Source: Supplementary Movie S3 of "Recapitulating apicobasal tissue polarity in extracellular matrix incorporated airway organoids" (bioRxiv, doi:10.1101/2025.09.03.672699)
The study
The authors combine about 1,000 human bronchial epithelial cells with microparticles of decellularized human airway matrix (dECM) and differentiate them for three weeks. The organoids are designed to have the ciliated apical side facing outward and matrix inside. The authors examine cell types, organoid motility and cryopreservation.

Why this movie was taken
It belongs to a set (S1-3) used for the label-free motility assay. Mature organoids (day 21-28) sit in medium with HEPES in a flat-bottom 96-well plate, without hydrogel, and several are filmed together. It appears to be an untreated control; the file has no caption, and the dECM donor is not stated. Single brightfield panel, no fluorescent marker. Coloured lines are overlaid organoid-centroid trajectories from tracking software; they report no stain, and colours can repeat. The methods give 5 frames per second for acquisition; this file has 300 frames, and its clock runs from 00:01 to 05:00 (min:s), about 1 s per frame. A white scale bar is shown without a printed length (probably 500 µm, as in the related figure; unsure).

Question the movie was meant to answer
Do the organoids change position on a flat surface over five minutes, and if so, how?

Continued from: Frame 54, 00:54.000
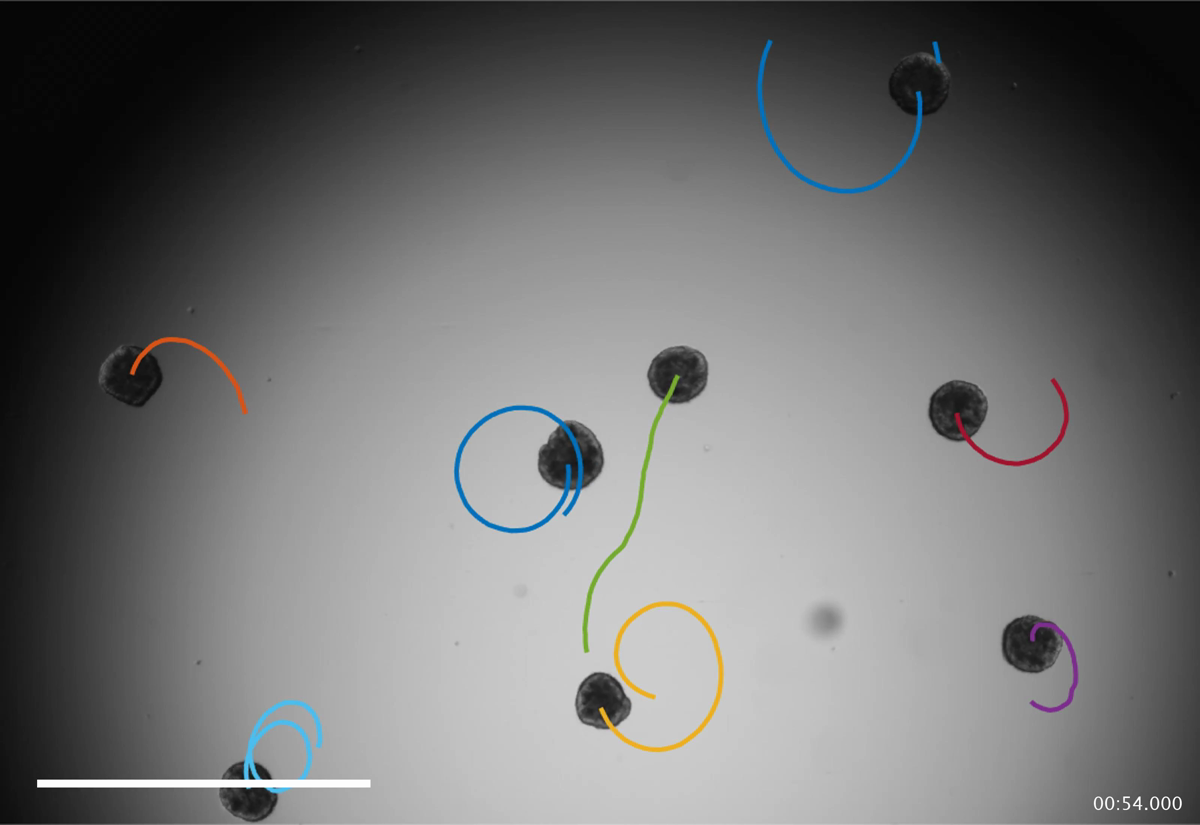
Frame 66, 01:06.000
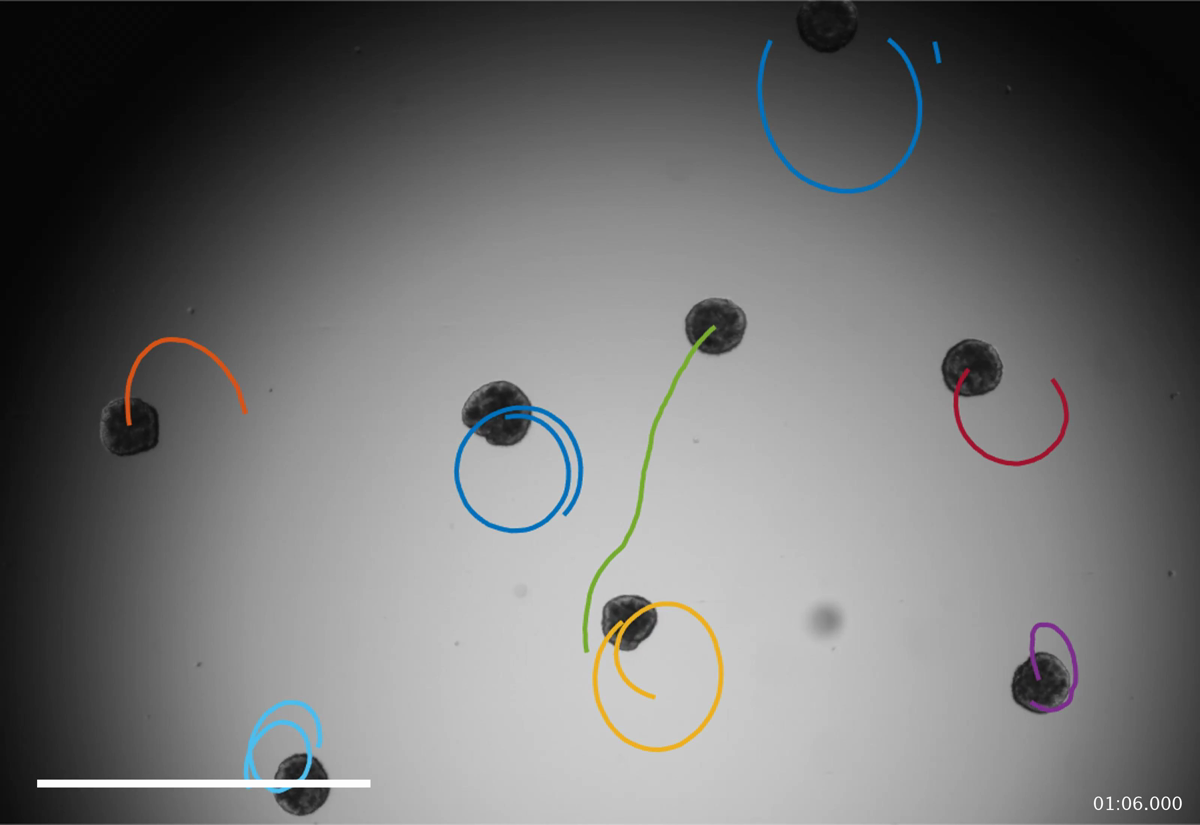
The organoids' turning sense survives changes in path, so the cilia-driven torque seems more persistent than the exact orbit. The lower-left organoid dips past the field edge, then swings across and back upward. It is still turning counterclockwise, so its straighter run was an interlude in a displaced loop, not a loss of torque; its stalled track is only a detection gap. The uppermost organoid completes a lap in just under a minute and skirts the edge again.

The lobed organoid bends clockwise back onto its first loop, its bulge turning with it. That weakens a lasting shift in thrust-to-torque ratio and makes distortion beside the round neighbour more plausible. The central organoid keeps its inner lap, its notch swinging from the left flank toward the underside.

The slow lower-right organoid nears its starting point on a narrow counterclockwise loop. The round organoid keeps veering clockwise well clear of neighbours, so it probably has a small, variable torque, not none.

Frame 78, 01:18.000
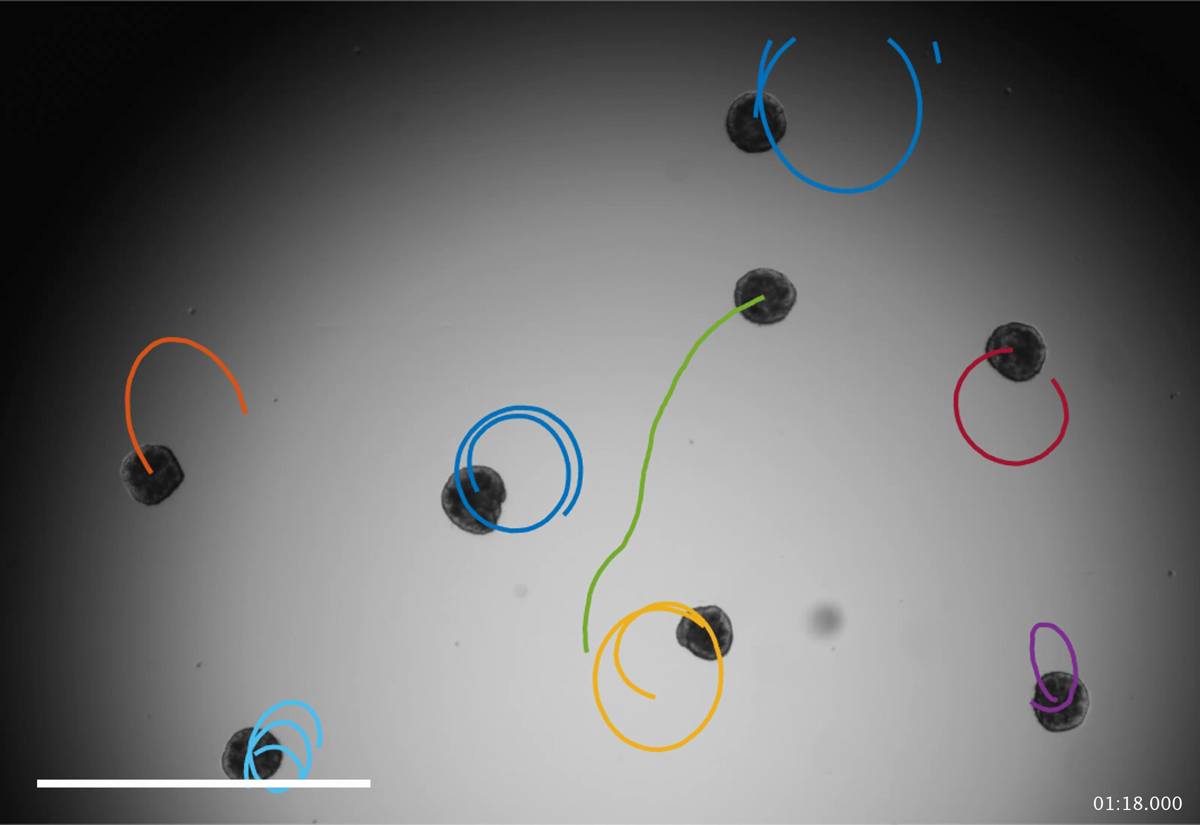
The central organoid keeps one face toward its orbit centre: the notch points down when the organoid tops the loop, then swings to the right flank as it descends the left side. One body turn per orbit is what a ciliary thrust fixed to the tissue would produce, and is hard to explain by passive transport.

Other organoids also repeat their routes. The lobed one now overlies the top of its first loop almost exactly, further evidence that its early arc was the distorted part. After about 77 seconds the upper-right organoid has turned through most of its clockwise loop and lies just under one diameter from its start, and the slow lower-right one has crossed its own starting arc. The lower-left organoid begins a third counterclockwise lap. Its loop tops come every 32 to 33 seconds, so its torque looks steady, yet each is displaced downward from the last. A small suspended particle near the left organoid drifts downward at a similar rate, under a tenth of the faster organoids' speed, so weak local flow could contribute to that displacement, although the left organoid may itself have stirred the particle.

The round organoid's clockwise bend has persisted since 00:54, suggesting a weak but sustained torque.

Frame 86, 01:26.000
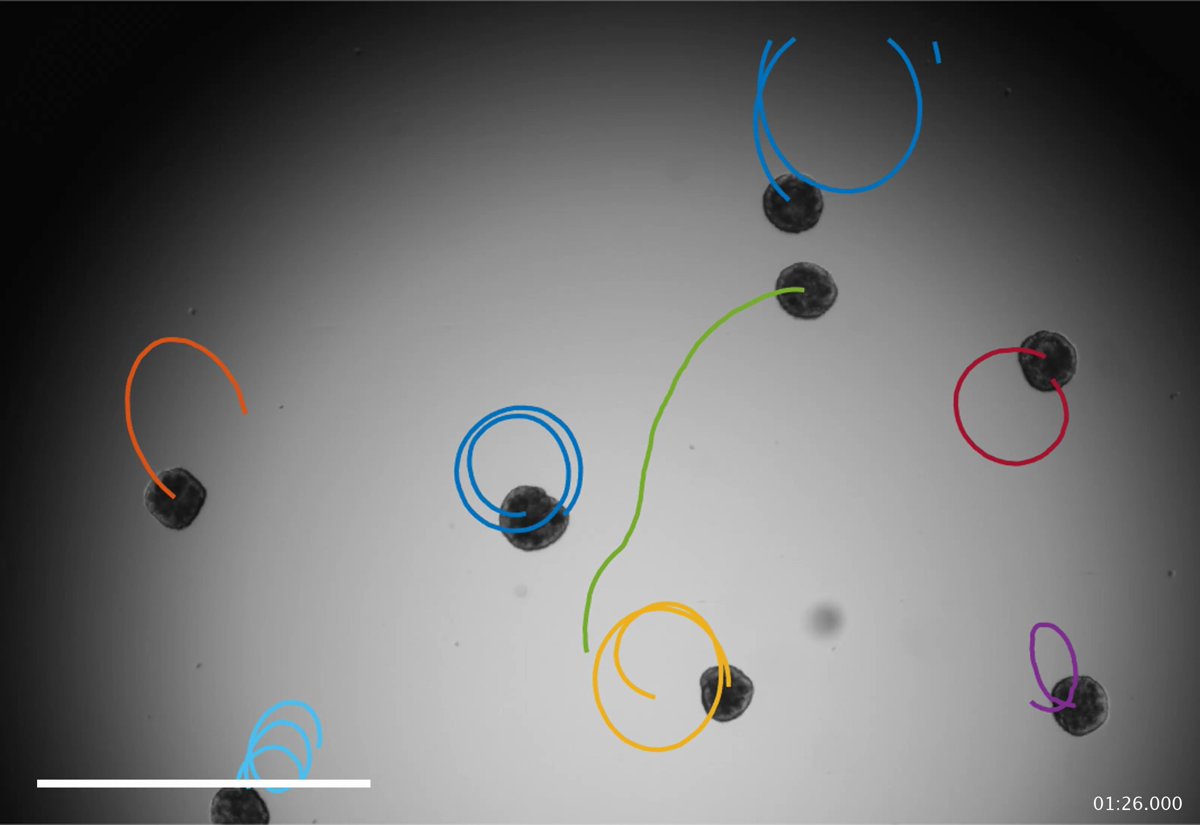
The fastest organoid and the straightest traveller now converge, creating another natural test of neighbour effects. The uppermost organoid runs about one and a half body diameters down its counterclockwise loop, roughly twice as far as the round one, which keeps bending clockwise until it heads almost straight across. A gap of about half a diameter remains, without contact. The round organoid was turning before its neighbour came close, so its own torque is still the simpler explanation. The uppermost one runs outside its first lap, but that shift also began earlier, so I would not yet infer attraction by cilia-driven flow.

The central organoid passes the bottom of its orbit with its notch swung toward the upper side, still facing the orbit centre, which extends the evidence for tissue-fixed propulsion. The upper-right organoid closes to within half a diameter of its start. The left one keeps turning counterclockwise, from steeply to obliquely downward and rightward, at an unchanged speed. The lower-left organoid's third lap carries it partly out of view, so the orbit keeps migrating while its turning sense holds.

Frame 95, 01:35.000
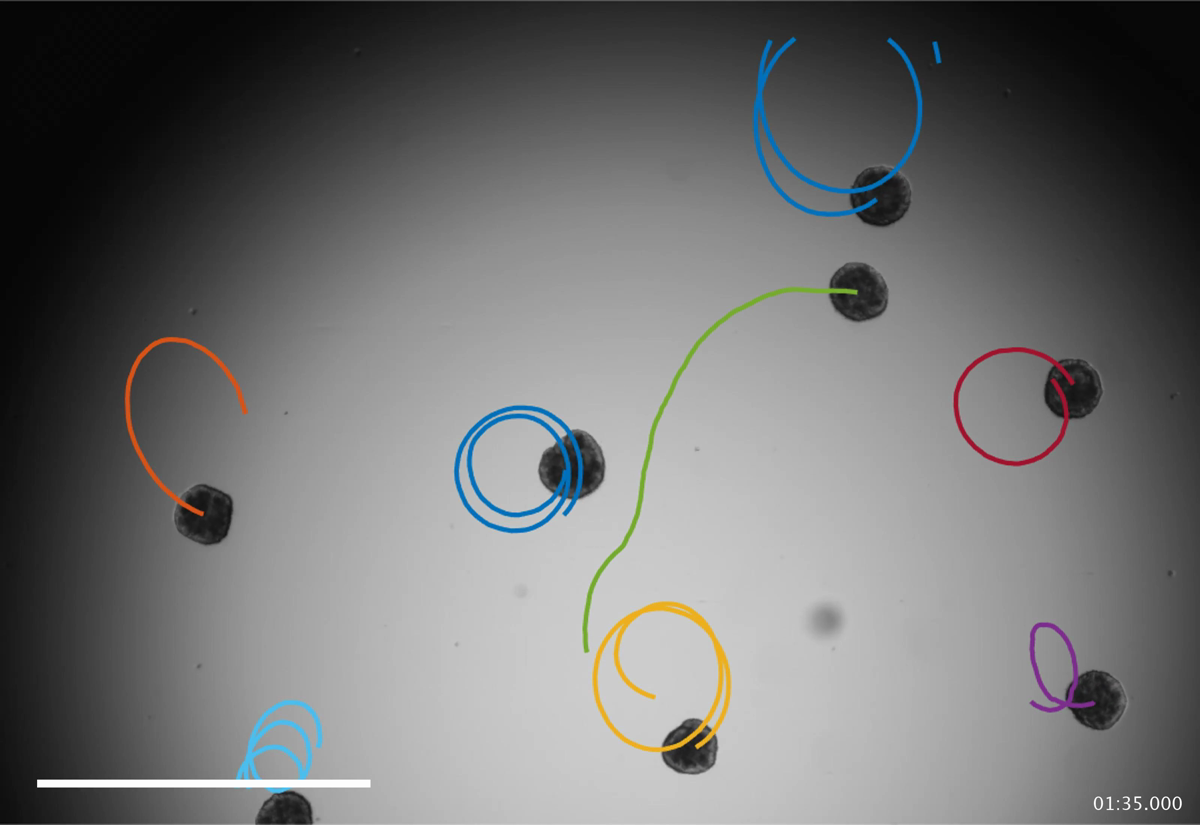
The two converging organoids pass without touching or capturing each other, so any ciliary flow between them at this distance is too weak to overcome their own propulsion. Their gap narrows to about a quarter of a body diameter midway through the interval, then widens as the faster uppermost organoid overtakes and curves upward in its usual counterclockwise sense. The round organoid responds in two ways that do not match: its path flattens to a nearly straight course, yet its body turns clockwise faster than before, about 24° in eight seconds against 10° in the previous eight. Its torque has therefore neither faded nor been cancelled. More likely, flow from the neighbour pushes it sideways while also spinning it, though a change of its own tilt could look similar.

The central organoid completes its second lap in about 45 seconds, like the first, and starts a third with its notch now on the left flank, still facing the orbit centre. Such regular timing suggests steady ciliary output. The upper-right organoid finishes a clockwise lap in roughly twice that time, passing about a third of a diameter outside its start. The lower-left organoid sweeps rightward along the field edge, still counterclockwise.

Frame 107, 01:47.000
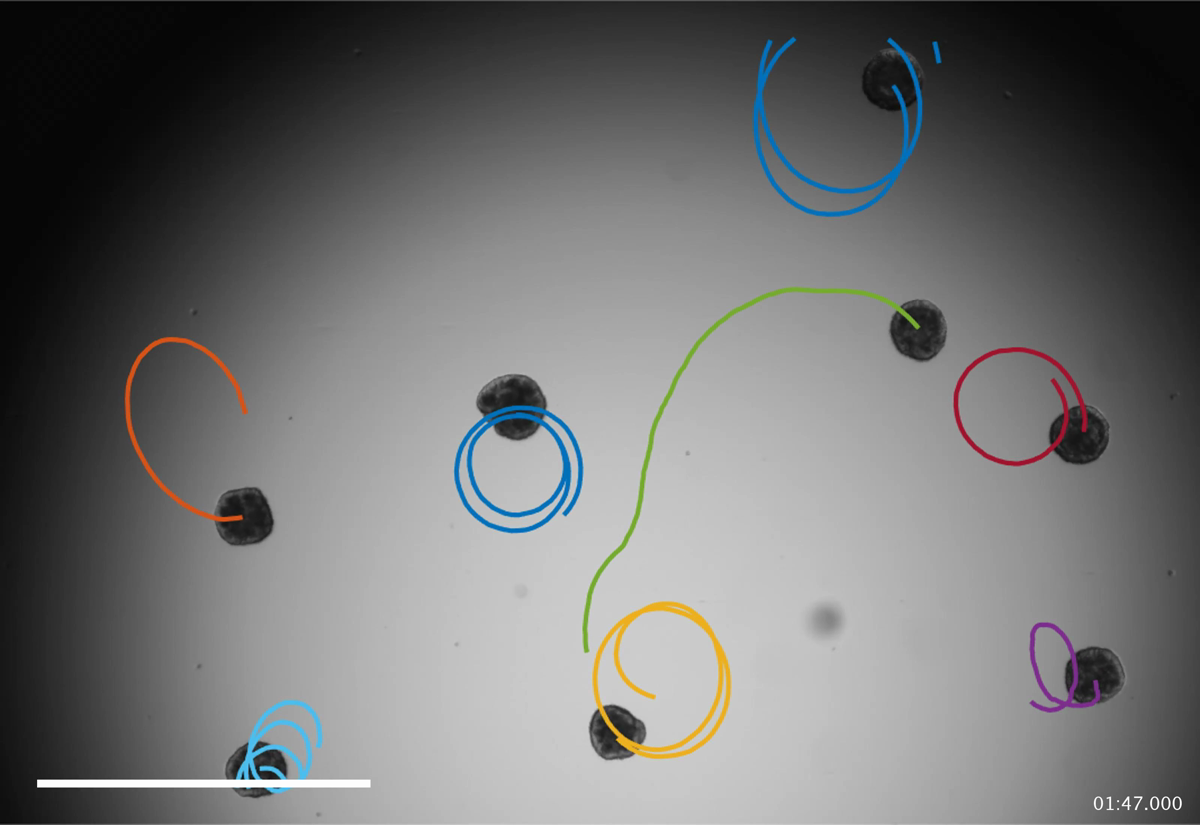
The round organoid's path resumes its clockwise bend once its fast neighbour has moved away, turning from straight across to obliquely downward. Path and body are now back in step, both turning clockwise by roughly 20 to 30° every eight seconds. Since the body never stopped turning during the pass, the straight stretch is better explained by sideways displacement in the neighbour's flow than by a loss of torque.

The lower-left organoid turns back into view and begins its fourth lap. The tops of its successive counterclockwise loops step downward by a similar amount, about a third of a body diameter each, and still arrive about every 32 seconds. Such even steps fit a small bias repeated every turn, perhaps uneven propulsion as it rotates, a steady tilt, or weak local flow.

The central organoid covers another quarter-orbit with its notch swinging to the underside, still facing the orbit centre. The uppermost organoid now runs inside its first lap after running outside it on the far side, so its loop has shifted, not enlarged.

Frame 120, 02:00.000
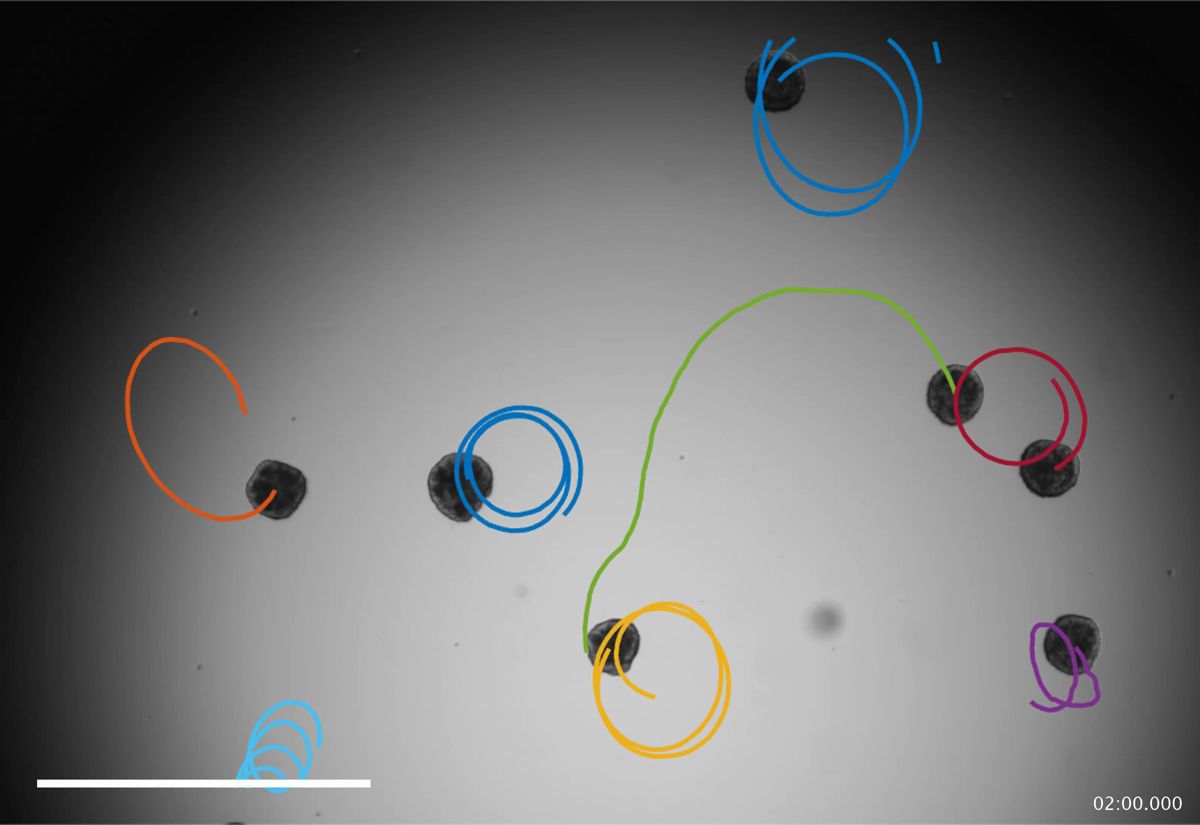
The round and upper-right organoids now converge, setting up a third neighbour test. Each keeps its clockwise bend, and their gap shrinks from just over two body diameters to about one. Their own ciliary thrust and torque explain this approach without attraction. The round one's body and path still turn together, but more slowly, by about 14° in eight seconds. Its quicker turning thus belonged to the pass and the seconds after it, which fits a spin added by the fast neighbour's flow, although its own output may simply vary.

The uppermost organoid rounds the top of its loop about half a diameter lower than last time and begins its next descent inside both earlier ones. Its propulsion looks unchanged, so the orbit is sliding down rather than closing up.

The central organoid covers another quarter-orbit almost along its second lap, its lobed outline turning counterclockwise with it, so its ciliary output looks steady. The lobed organoid climbs its clockwise loop again. The lower-left organoid slips almost wholly out of view as its orbit keeps migrating; its halted track does not mean its cilia have stopped.

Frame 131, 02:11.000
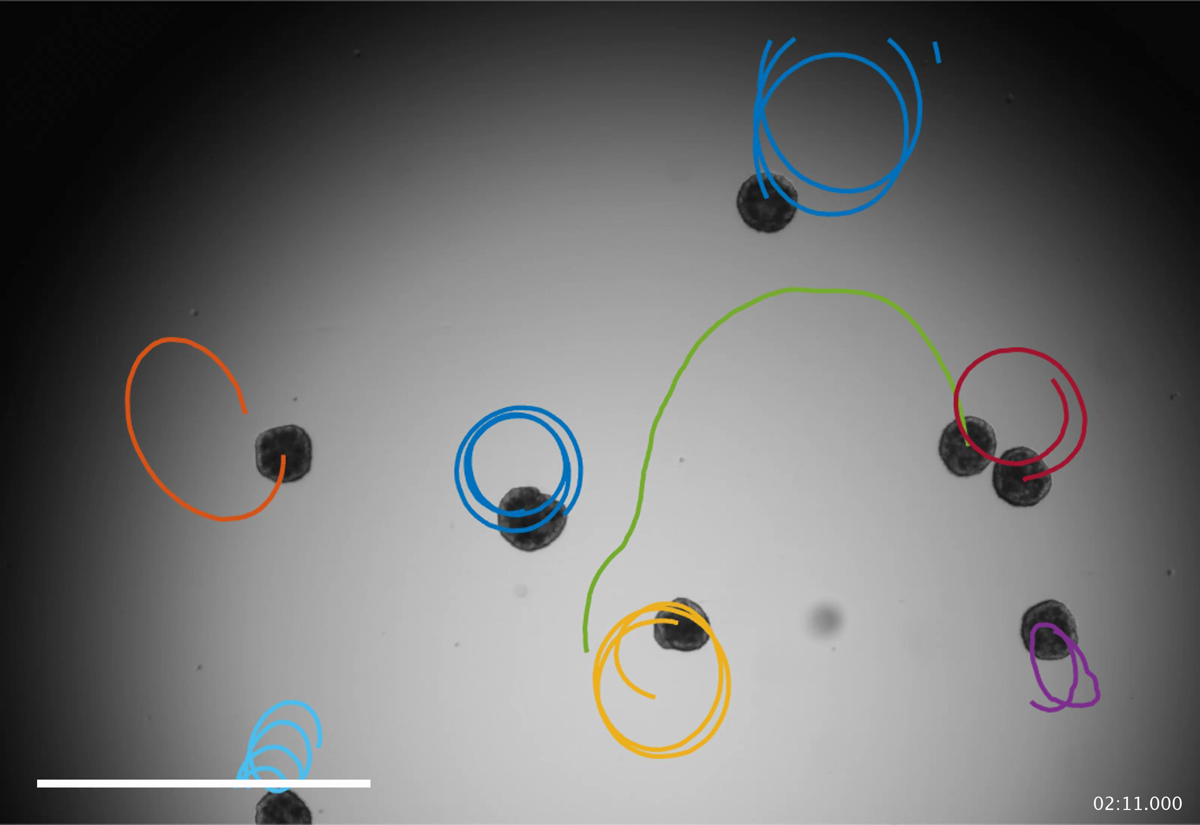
The round and upper-right organoids have closed from about one body diameter apart until their rims almost touch, so flow or contact can now act on both. Ciliary propulsion still explains the approach: each was already heading for this spot. As the gap closes, the round organoid's path straightens and, unlike during the earlier pass, its body almost stops turning as well, so its clockwise torque is now being opposed or has briefly lapsed. The upper-right organoid covers only about half a diameter, slower than its lap average, perhaps because fluid squeezed between them resists it.

The left organoid shows directly that these tissues move the fluid around them. A small particle lying ahead of it is swept along its heading, at roughly half the organoid's speed, while still about half a diameter from its rim. The left organoid now heads upward, almost closing its slow counterclockwise loop.

The uppermost organoid descends two diameters and swings outside both earlier laps, as a downward-moving orbit should; its propulsion stays strong. The lobed organoid rounds its loop top inside earlier laps, still clockwise, while the central one retraces its orbit. The lower-left one re-enters view, confirming that only its detection had stopped.

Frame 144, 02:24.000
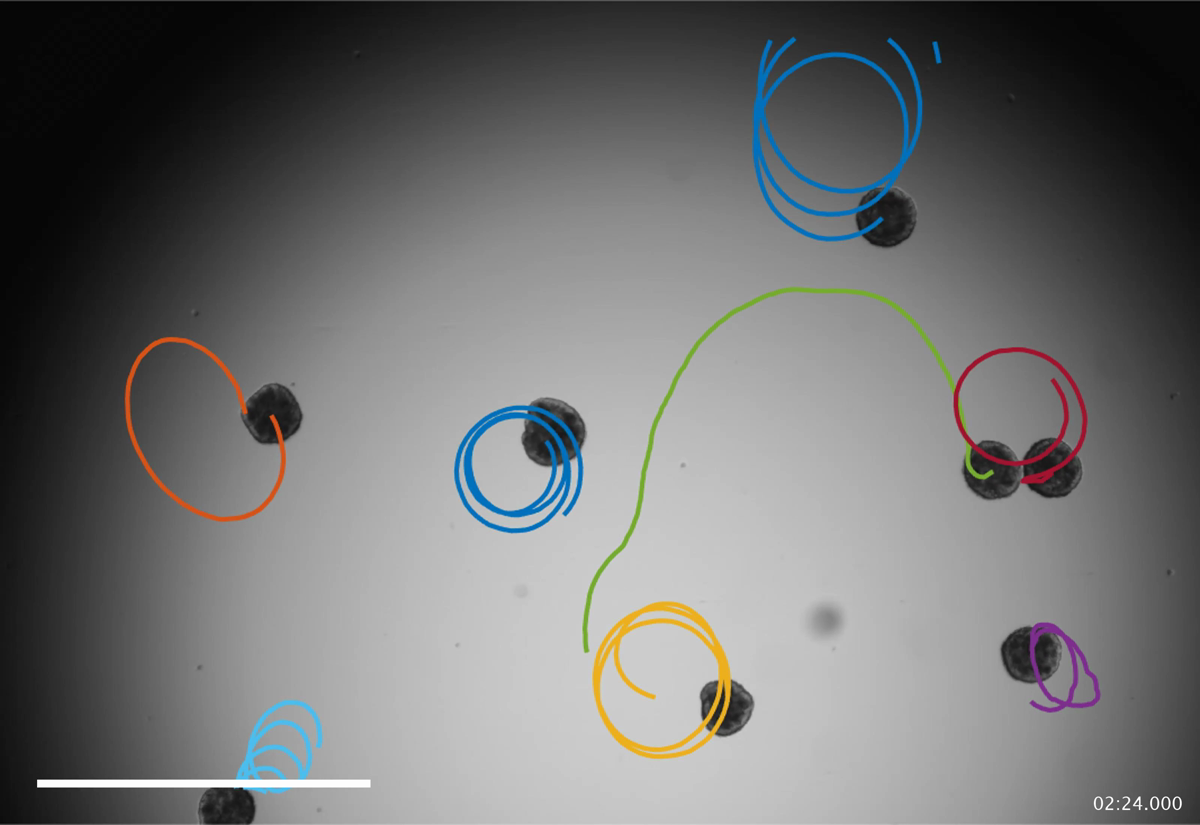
The round and upper-right organoids now move as a pair, showing that a close neighbour can override an organoid's usual path. Their rims stay at or near contact for 13 seconds. The upper-right organoid stalls and then backs away from its leftward course, while the round one hooks counterclockwise, against its recent clockwise bend, and follows it. The round one's body also spins about 70° counterclockwise, against its own sense and far faster than it ever turned alone, while the upper-right body hardly turns overall. One epithelium therefore rolls against the other, much like a gear driven by its normally clockwise partner, and then comes nearly to rest against it. Contact, cilia-driven flow in the narrow gap, or both could transmit that spin; in models of swimming spheres near walls, too, most of the interaction comes after contact [PMC10300678]. The line joining the two swings about 30° counterclockwise. Whether their epithelia adhere will show only if they fail to separate.

Isolated organoids keep their turning senses. The central one completes a third lap, again in about 45 seconds. The uppermost one's loop bottoms step downward by about 0.4 body diameter per lap, resembling the lower-left one's migration. Weak local flow could contribute to both, but the central orbit shows no comparable shift.

